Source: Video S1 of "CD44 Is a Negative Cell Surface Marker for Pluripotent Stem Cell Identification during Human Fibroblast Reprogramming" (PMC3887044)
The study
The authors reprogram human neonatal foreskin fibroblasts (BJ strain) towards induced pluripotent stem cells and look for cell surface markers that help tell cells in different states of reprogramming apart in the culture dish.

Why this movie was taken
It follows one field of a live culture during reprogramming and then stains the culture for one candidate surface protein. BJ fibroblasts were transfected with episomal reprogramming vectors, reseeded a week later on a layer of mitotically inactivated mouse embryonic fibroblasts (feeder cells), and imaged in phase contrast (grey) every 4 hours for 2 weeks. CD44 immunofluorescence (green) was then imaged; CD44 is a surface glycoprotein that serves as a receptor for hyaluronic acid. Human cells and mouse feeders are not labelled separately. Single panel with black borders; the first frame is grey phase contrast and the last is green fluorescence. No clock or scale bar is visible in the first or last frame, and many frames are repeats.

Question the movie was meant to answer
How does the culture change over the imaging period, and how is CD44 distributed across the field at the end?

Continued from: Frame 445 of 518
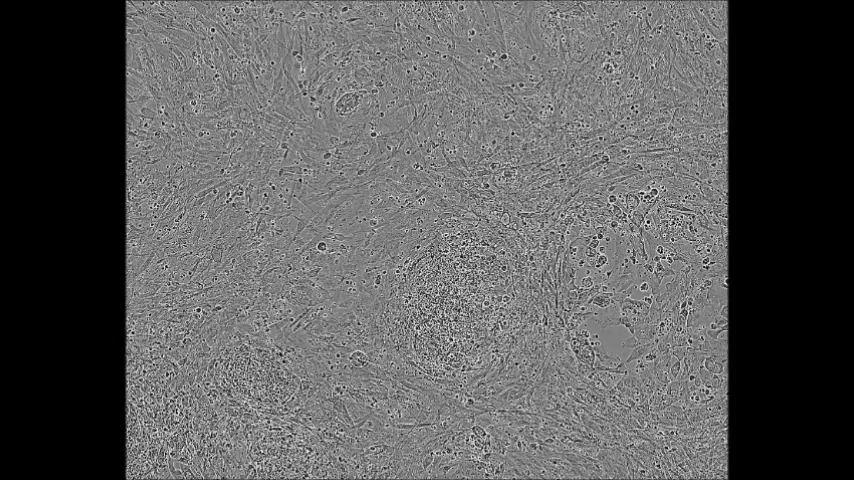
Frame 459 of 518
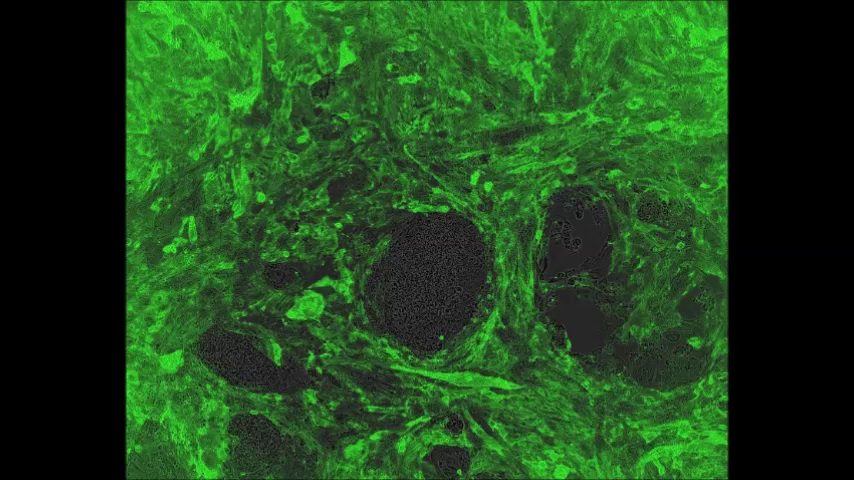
The cohesive colony cells carry little or no detectable CD44, while the mesenchymal cells around them carry plenty. The central colony still shows its fine texture of packed cells, yet CD44 stops abruptly at its smooth oval edge, where CD44-positive fibroblasts wrap around it, and its interior shows only about 1% of the typical surrounding signal. The packed lower-left island, at about 5%, and several smaller compact groups, at about 10-20%, are also CD44-low, so this difference recurs across sites. It fits silencing of the fibroblast programme: established human iPS cells have far less total CD44 transcript than fibroblasts (PMC12939047). One staining cannot date the loss or prove pluripotency, and poor antibody access to dense colonies is possible.

Low signal alone is not a cell state: the two smooth, dark gaps at right are bare substrate, now larger, probably because cells detached during washing or staining. Clumped rounded cells there also lack CD44, perhaps because they are dying. CD44 varies among spread cells, possibly reflecting human versus feeder identity or uneven illumination. The lower-left island I called poorly bounded has a clear molecular boundary.

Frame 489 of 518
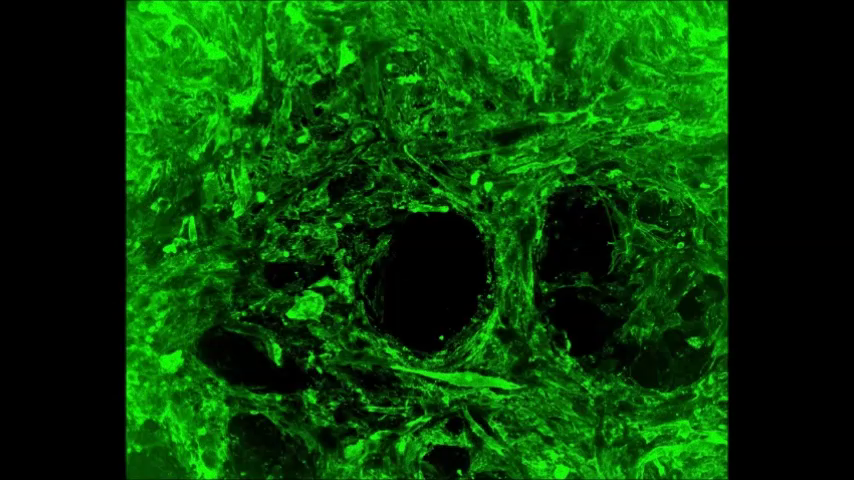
The cells themselves did not change here: the phase-contrast layer has been removed, leaving CD44 alone on the same stained culture. The central colony's interior is now as dark as the bare gaps to its right, so its packed cells carry no CD44 detectable above background, although display clipping or compression could hide a weak signal. CD44 alone therefore cannot tell a negative colony from empty substrate; the earlier phase texture is still needed.

The boundary is not equally sharp everywhere. CD44-positive strands lie just inside the colony's left margin, probably fibroblast processes overlapping its edge, though border cells retaining some CD44 are possible. The patch at far lower right keeps a faint, diffuse signal, about a quarter of that on the surrounding cells. It is not a packed colony: in the phase layer, and in the live culture just before, that area holds broad, flat cells with visible outlines. Flat cells can therefore also be CD44-low, perhaps because they are partly reprogrammed, differentiating, or so thin that they carry little signal. Fine CD44-positive processes and specks border the gaps, probably from spread cells and material they left on the substrate.

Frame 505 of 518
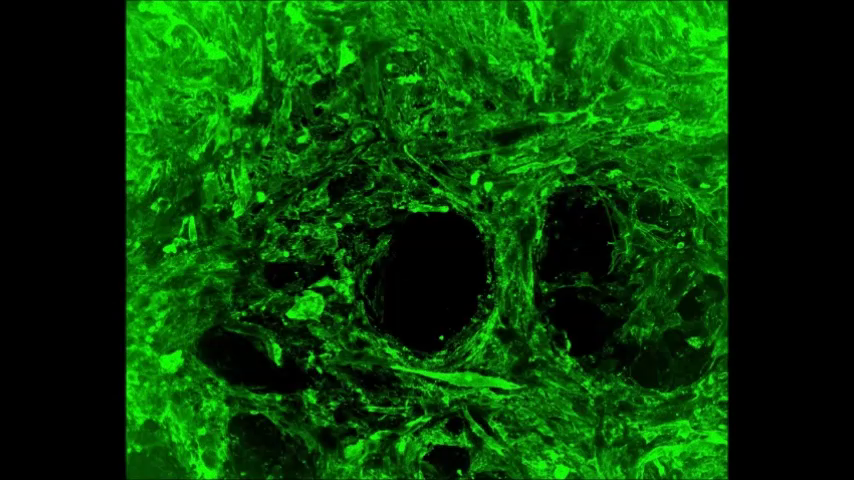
The culture did not visibly change: the same stained image is being held, so CD44 strands, cell outlines and dark areas all stay in place, and this interval gives no evidence about further reprogramming.

The held image does support CD44 sitting mainly at the surface of mesenchymal-looking cells. Signal traces fibroblast processes and cell rims, and it follows the fibroblasts curving around the central colony, while the colony's interior stays dark. The long spindle cell just below the colony stains strongly along its whole length, so closeness to a CD44-low colony does not by itself lower CD44. The lower-left island has a CD44-positive strand along or across part of it, probably an overlying fibroblast, so the clear boundary I described there is locally interrupted. Whether the CD44-low cells are fully reprogrammed would need a pluripotency marker.

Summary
Fibroblasts carrying reprogramming episomes share a dish with non-dividing feeders, and a few cell groups leave the migratory, mesenchymal state to become cohesive colonies. The live part holds 60 distinct images. At the stated 4 hours each they span about 10 days, roughly 45 frames per day, and the plate shifts about every six images, as daily handling would cause. If they cover the full two weeks, the days below are underestimates.

Through frame 69 (about day 1.5), spindle-shaped fibroblasts shifted and realigned, and rounded cells slowly accumulated. A right-hand aggregate, traceable to a small clump in frame 1, and a central patch stood out by frame 137 (about day 3). Between frames 205 and 271 (about days 4.5–6), the central group roughly doubled in area into tightly packed small cells, as expected of proliferation with stronger cell-cell adhesion. It doubled again by frame 421 (about day 9), at about half the pace, while the notch between its lobes narrowed to a pocket and closed before frame 391. Fibroblasts curved around it. Other groups compacted, relaxed or blurred, and the right-hand cluster broke up between frames 355 and 445, leaving bare substrate. Rounded cells surged for one or two images at a time, several times together with shifts of the plate, so handling or feeding probably stirred them up. CD44 staining, from frame 459, showed fibroblasts strongly positive and the central colony negative; later frames hold the same stained image.

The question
The movie answers it partly. The culture clearly changes from a dispersed fibroblast layer (frame 1) to compact colonies within aligned fibroblasts (frames 279, 355 and 437). CD44 is abundant on surrounding spread cells but at or near background in the central colony and lower-left island, and low in several smaller compact groups (frames 459–505). Frame 459 is decisive because it retains phase texture, separating CD44-low cells from empty gaps at right. Low CD44 also fits other work, in which human iPS cells have much less total CD44 transcript than fibroblasts (PMC12939047). One endpoint staining cannot show when CD44 fell, and without pluripotency or species markers the movie cannot establish that these cells are reprogrammed, or which surrounding cells are human. Losing a fibroblast marker and gaining pluripotency markers need not coincide: many SSEA4- and TRA-1-60-positive cells still carry the fibroblast marker CD13 during reprogramming (PMC3612089). Poor antibody access and display clipping remain possible.

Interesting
First, low CD44 was not confined to tidy, packed colonies. The lower-left groups repeatedly lost their sharp margins yet stained low, so the molecular change may be more stable than compaction. A patch of broad, flat cells at far lower right had only about a quarter of the surrounding signal; these could be partly reprogrammed, differentiating, or simply thin. Confidence is moderate, since overlying fibroblasts can blur margins. Live CD44 labelling with E-cadherin and NANOG staining would test it.

Second, similar-looking clusters had opposite fates. The central group expanded while the right-hand cluster, present from the start, recoiled and disintegrated. The contrast is clear; the cause is unknown, perhaps incomplete reprogramming, apoptosis or weak matrix adhesion. Live caspase and integrin reporters, lineage tracing and ROCK or p53 inhibition could separate these.

Third, fibroblasts wrapped the central colony as its growth slowed, but it did not stop: the area still doubled between frames 279 and 421. The ring might confine the colony mechanically, or fibroblasts may simply align along a growing obstacle. Confidence in the alignment is high, in confinement low. Laser-cutting the ring, or removing fibroblasts locally, should speed the colony's spread if it is confined.

